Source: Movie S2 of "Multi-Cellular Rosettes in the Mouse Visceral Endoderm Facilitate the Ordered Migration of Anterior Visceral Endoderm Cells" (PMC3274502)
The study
The authors study cell packing and cell movement in the visceral endoderm (VE), the single-layered epithelium covering the egg-cylinder stage mouse embryo (about 5.5 days post coitum). A subset of its cells, the anterior visceral endoderm (AVE), is known to migrate within this sheet. They combine fixed embryos, mutants, live imaging and a mathematical model.

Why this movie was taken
To follow individual VE cells in a living embryo during the period of AVE migration. The embryo carries the Hex-GFP transgene, with no other mutation stated, and is cultured on the microscope. Grey is transmitted-light DIC, showing cell outlines; green is Hex-GFP, marking AVE cells. Left and right panels show the same images; on the right, five representative cells are outlined in yellow, cyan, red, magenta and green so they can be followed. The green outline is a drawn label, separate from the GFP signal. Distal appears to be at the bottom and proximal at the top, as in the related figure. Five focal planes were taken every 15 min; outlines were judged from all planes. Eight frames, clock 0h:00m to 1h:45m. The caption gives a 50 µm scale bar, but none is evident in the frames checked.

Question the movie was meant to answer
How do the shapes, positions and contacts of the outlined cells compare over time, if they change at all?

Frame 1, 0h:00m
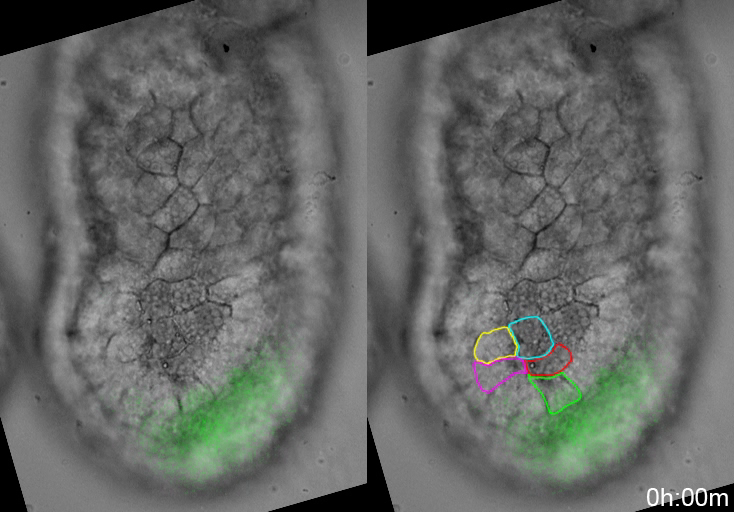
The visceral endoderm (VE) is a single-layered epithelium wrapping the egg cylinder, covering the epiblast distally and the extraembryonic ectoderm proximally. Its cells are joined by apical junctions, so the sheet has to stay sealed even when cells move within it. From other work, AVE cells arise at the distal tip and migrate proximally to the future anterior side, stopping near the epiblast–extraembryonic boundary. There they secrete Nodal and Wnt antagonists that help pattern the underlying epiblast. Moving through an intact sheet requires neighbours to change shape, exchange contacts or be carried along, and following five cells tests which of these occurs.

At the start, Hex-GFP marks a broad domain at the distal tip that extends further up one flank. The AVE has therefore probably begun to move, although an oblique view of the embryo could add to this asymmetry. The five tracked cells lie in the distal half, probably over the epiblast. Four are free of visible Hex-GFP; the most distal one overlaps the dim edge of the domain, which could be its own weak signal or out-of-focus light from AVE cells beside or beneath it. They are compact polygons forming a connected group: two proximal neighbours sit side by side, one above a tapering cell and the other above a small, flattened cell. That flattened cell touches the tapering cell's tip and borders the most distal cell, nearest the AVE. These contacts are the baseline; one frame cannot show movement.

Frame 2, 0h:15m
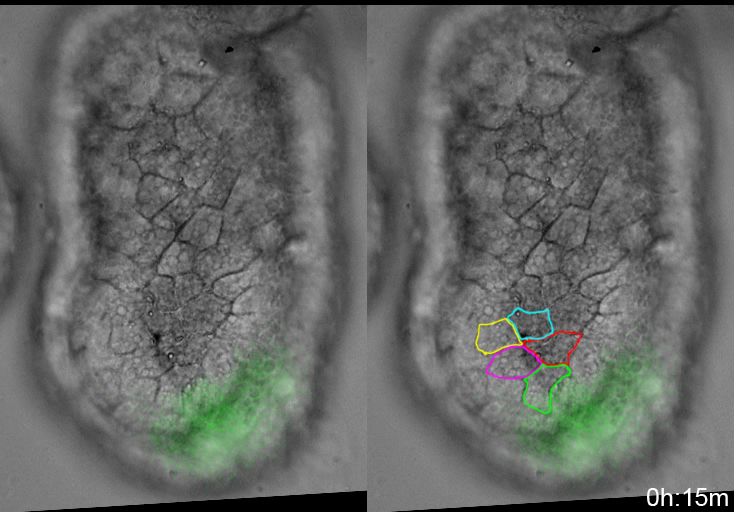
Over these 15 minutes, the VE cells change shape while the group stays together, as expected of a sheet that can deform without opening its junctions. The flattened cell stretches into an angular shape with a pointed corner on its AVE-facing flank. The tapering cell becomes lens-shaped and fits more broadly against it, and the most distal cell becomes concave and irregular.

The tapering cell now also appears to abut the most distal cell, where before only its tip came close. The two proximal cells still share a border, and the flattened cell remains against the most distal one. Shortening and lengthening of junctions, probably driven by cortical actomyosin, could produce these changes. However, the embryo's orientation and the focus also shifted, so a lasting neighbour exchange is not established.

The Hex-GFP domain shows no clear proximal advance, so these shape changes cannot yet be tied to a measurable step of AVE migration.

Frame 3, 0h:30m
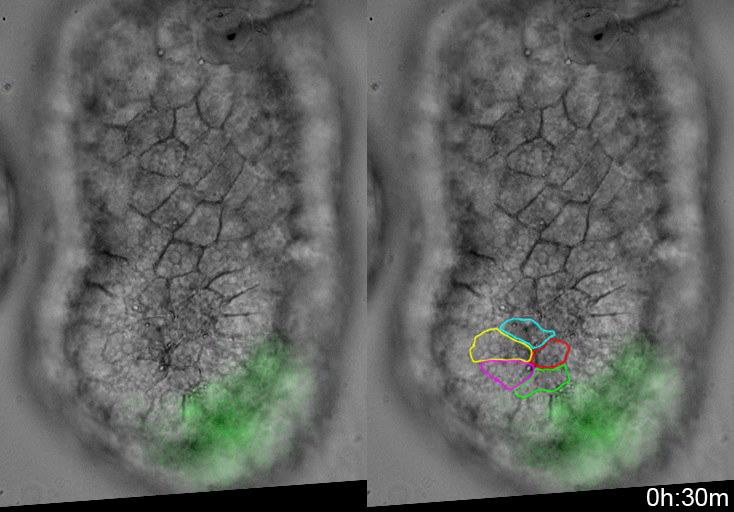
The tracked VE cells are probably exchanging contacts as well as changing shape, because their shared borders are being redistributed without any visible gap in the sheet. At 0h:15m, the two proximal neighbours, the flattened cell and the tapering cell nearly met at one point. Now the proximal neighbour above the tapering cell has elongated toward the flattened cell and shares a short border with it. Meanwhile, the border between the flattened and tapering cells has shrunk almost to a point, and the tapering cell lies along more of the most distal cell. Shrinking one junction while lengthening another is how epithelial cells intercalate in other tissues, usually through actomyosin tension and adhesion remodelling.

Shapes change quickly too: the flattened cell loses its pointed corner and becomes compact, while the most distal cell switches from proximodistal to transverse elongation. Focus and orientation also differ, so the new contact needs to persist. Hex-GFP reaches slightly higher along the flank, too small a shift to count as AVE advance.

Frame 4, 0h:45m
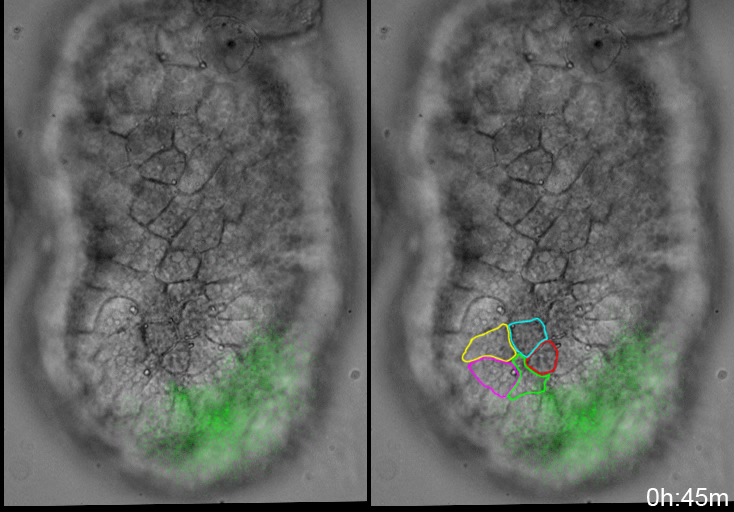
The most distal tracked cell is now intercalating between its neighbours. It sends a narrow proximal arm up between the tapering and flattened cells, reaching the corner where the two proximal cells meet. The flattened cell, now an upright oval, is therefore separated from the tapering cell, whose border with it had already shrunk nearly to a point. This supports the earlier reading of junction shrinkage, with new contacts growing roughly along the proximodistal direction.

The short border between the flattened cell and the proximal neighbour above the tapering cell did not persist, so that contact was transient or misjudged. The other proximal cell goes from a flattened shape to a compact polygon, and no gap opens in the sheet. Junctional actomyosin tension probably drives this, although pulling by moving neighbours is also possible. The new arm is thin and needs to persist.

Hex-GFP reaches only slightly further proximally, and with the embryo's small shift this is not yet clear AVE advance.

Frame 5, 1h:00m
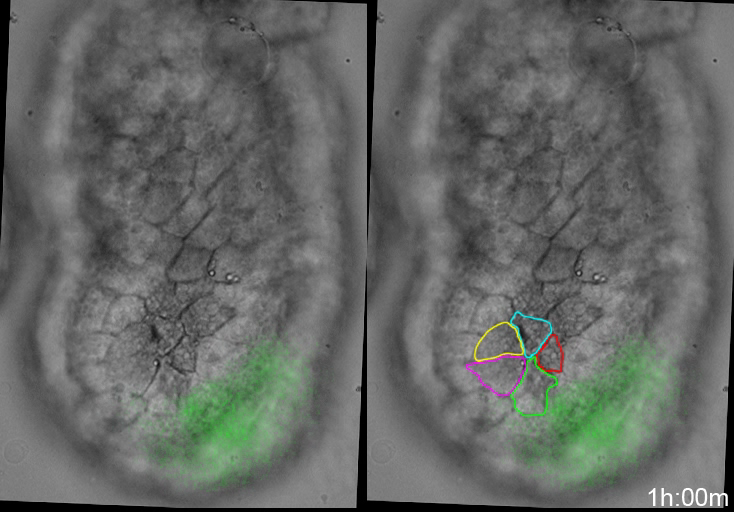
The five VE cells are now gathering around a shared meeting point, a rosette-like arrangement. The most distal cell keeps its proximal arm between the tapering and flattened cells, so the contact seen at 0h:45m has persisted and intercalation is better supported. Its tip still meets both proximal cells and the tapering cell, and the proximal cell above the flattened one has become a wedge pointing at that spot. The flattened cell, now narrow, has a corner just beside it, so this is close to, but not clearly, a single five-cell vertex.

In other epithelia, such clusters form when actomyosin shrinks several linked junctions together, and they can resolve into new neighbour pairs. That is probably happening here, but myosin is not imaged.

The most distal cell also extends distally, so it is elongating rather than advancing as a whole; some apparent growth may come from the altered focus. Hex-GFP shows no proximal advance, so the earlier slight rise was not sustained.

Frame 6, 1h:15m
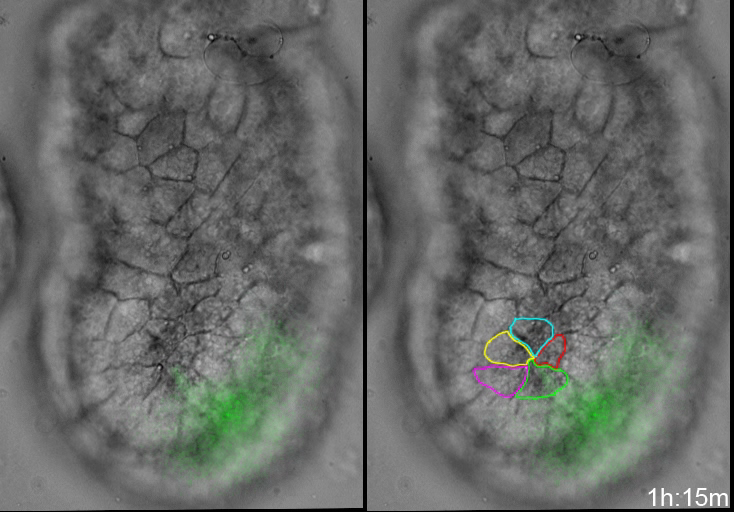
The five VE cells have now drawn together into a clear rosette. Each tapers inward like a wedge, and their tips meet at, or very near, one point. The flattened cell completes it: its corner lay just beside the meeting place at 1h:00m and now reaches the centre. The tapering cell's corner is very slightly distal, so tiny contacts may remain between other members. Keeping the junctions joined while several shrink together would let neighbours rearrange without opening the sheet. Contractile actomyosin is probably involved, but it is not imaged.

The most distal cell keeps its central contact but loses its long proximodistal shape, becoming short and transversely broad against the flattened cell. Its distal extension at 1h:00m was therefore transient or partly a focus effect, and its intercalation has gone no further than the rosette centre.

An AVE cell now seems to reach toward the rosette. A narrow finger of Hex-GFP leaves the domain and crosses the most distal cell's outline, ending just short of its border with the flattened cell, a little under one cell diameter from the domain. A pointed Hex-GFP edge overlapped the most distal cell at 0h:45m but was not seen at 1h:00m, so the finger may be new or only newly in focus. In other work, migrating AVE cells send protrusions proximally from their basal side, beneath neighbouring cells (PMC2914637). That is the likeliest reading here, though weak expression in part of the outlined cell cannot be excluded from this frame. On the flank, the domain's edge also sits slightly higher.

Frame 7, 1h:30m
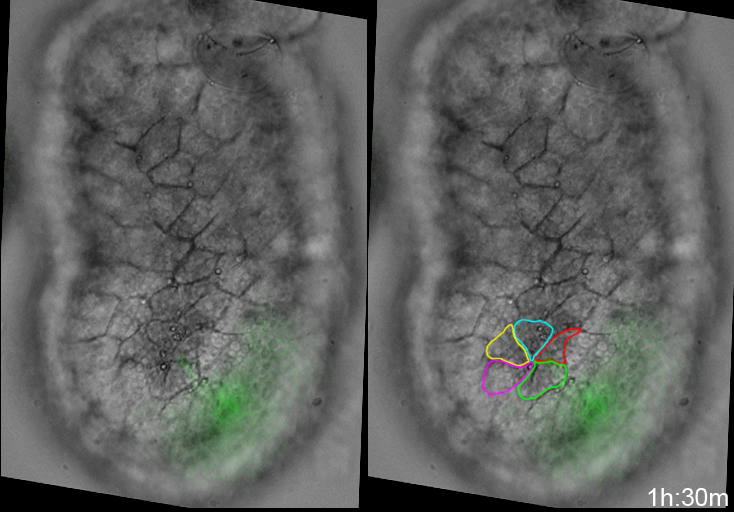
The rosette persists, so the shared vertex is a held arrangement lasting at least 15 minutes rather than a momentary alignment. The tapering cell has shortened and its corner now reaches the centre beside the other four tips, making the five-cell meeting more convincing, although tiny contacts there could still be unresolved.

Holding a common centre does not freeze the cells. The flattened cell extends a pointed corner proximally, toward the AVE-side flank, while its broad border with the most distal cell remains. The proximal cell above the tapering cell becomes more triangular. Tension at the shared vertex probably balances while outer edges are remodelled; neither is measured, and the embryo's tilt may exaggerate some shapes. No new neighbour pair has resolved.

The Hex-GFP finger has persisted and now runs past the most distal cell: its tip crosses that cell's border and lies within the flattened cell's outline, close to the rosette centre. It is about one cell diameter long. Signal that passes from one outlined cell into the next without following their junctions is better explained by an AVE cell's protrusion at another depth, probably basal, than by expression in either cell. The AVE is therefore reaching toward the rosette even though the bulk of its domain makes no clear advance since 1h:15m.

Further proximally, two clearly outlined VE cells keep their shared border, a hint that rearrangement is local.

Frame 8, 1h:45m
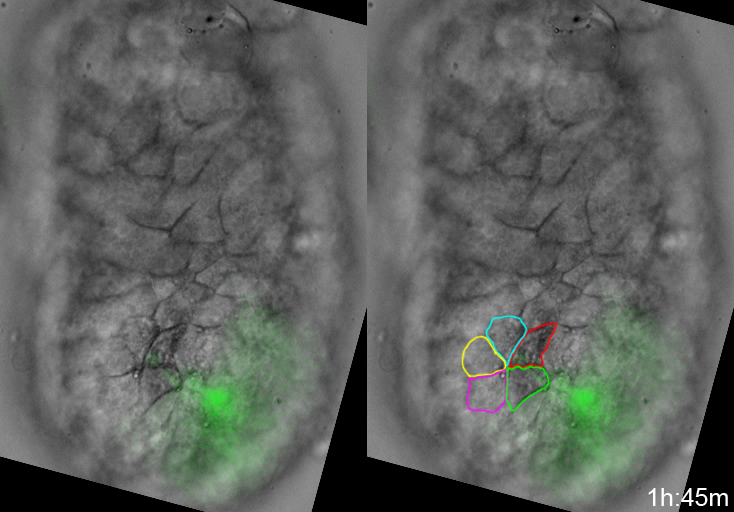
The VE rosette holds, with all five tips still converging at or very near one vertex 30 minutes after it became clear. It has not resolved into new neighbour pairs, so in this sheet it looks like a semi-stable arrangement rather than a brief step in a fast exchange.

The cells keep reshaping around that vertex. The flattened cell broadens into a slanted four-sided shape, the tapering cell becomes nearly square, and the proximal cell above it rounds outward. The most distal cell becomes triangular, sharing a straight, proximodistal border with the tapering cell. Junctional tension and pulling by neighbours could both contribute, and the embryo's changed tilt may exaggerate the differences.

The AVE protrusion is still there and now spans about one and a half cell diameters. It crosses the most distal cell and ends in a separate-looking Hex-GFP spot within the flattened cell, next to the rosette centre; the dim gap between them is probably a thin or out-of-focus stretch. It leads back toward the brightest part of the domain, perhaps the cell body that sent it out. In other embryos such protrusions last 1 to 2.5 hours and can precede movement of the cell body in the same direction (PMC2914637), so this cell may be probing a path under the rosette.

The domain's edge on the flank is also higher than at 1h:00m, by roughly half a cell diameter relative to the embryo's side. That may be a small AVE advance, but tilt and focus changed too.

Across the movie, the flattened and tapering cells lost their shared border, while the most distal cell reached both proximal cells, with no visible gap.

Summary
The visceral endoderm (VE) is a sealed epithelium, so its cells must reshape and exchange contacts to rearrange without opening it. At 0h:00m the five tracked cells, mostly outside the Hex-GFP domain, formed a connected patch in which the flattened cell touched the tapering cell's tip. By 0h:30m that contact had shrunk nearly to a point. At 0h:45m the most distal cell extended an arm between those two cells, reaching the proximal pair, and at 1h:00m the arm was still there. By 1h:15m all five cells were wedge-shaped and converged at or near one vertex, forming a rosette that lasted through 1h:45m while their outer edges kept reshaping. No gap was visible. Junctional actomyosin probably shrank the borders, although pulling by neighbours is possible. From 1h:15m a narrow Hex-GFP finger, probably a basal protrusion of an AVE cell, reached across the most distal cell, and by 1h:30m it entered the flattened cell's outline beside the rosette centre. The AVE domain's edge on the flank rose only slightly after 1h:00m, and tilt and focus may account for some of this. The movie shows the AVE and the rosette in close contact, but not that one causes the other.

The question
The movie answers this clearly for overall shape and arrangement, and partly for individual contacts and movement. The cells changed from an irregular patch at 0h:00m, through partial convergence at 1h:00m, to a five-cell rosette from 1h:15m to 1h:45m. The flattened and tapering cells lost their shared border, while the most distal cell reached both proximal cells, at least at the central vertex. Positions changed mainly relative to one another; the group made no obvious long-distance move. Shifting tilt and focus, 15-minute sampling and hand-drawn outlines leave the smallest contacts, exact shapes and net displacement uncertain. The movie does not show how the rosette resolves.

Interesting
1. The rosette lasts at least 30 minutes without resolving. In the study's other rosette movie, six cells are gathered near a common centre from 1h:45m to 3h:15m, loosening briefly at 2h:15m, so persistence is not peculiar to this embryo. The shared vertex may be stabilised, perhaps buffering strain in the sheet; a review reports that rosettes become much rarer when planar cell polarity is disturbed, and that modelling links them to orderly, coherent migration (PMC4216468). I am fairly sure of the persistence but unsure of the function. Longer, faster imaging with membrane and myosin reporters, plus laser cutting of junctions at the vertex, would test this.

2. The rosette forms beside the AVE, mainly from cells with little or no Hex-GFP. In other embryos, Hex-GFP-negative cells just ahead of the AVE exchange neighbours extensively, while cells over the extraembryonic ectoderm barely do (PMC3042994). Migrating AVE cells may impose local strain on these neighbours, but one embryo cannot establish this. Mapping rosettes in many embryos, and in mutants whose AVE fails to migrate, would test the link.

3. The Hex-GFP finger grows from a little under one to about one and a half cell diameters between 1h:15m and 1h:45m and ends beside the rosette centre. It crosses cell borders without following them, which fits the basal protrusions described in migrating AVE cells (PMC2914637). It becomes clear only when the rosette does, so it may exploit the rearranged cells, or help to pull them, or the timing may be chance or focus. Confidence is fairly high that it is a protrusion and low for any effect on the rosette. Confocal stacks with a membrane marker would show its depth and parent cell, and blocking Rac1, which AVE protrusions need, would test its role.

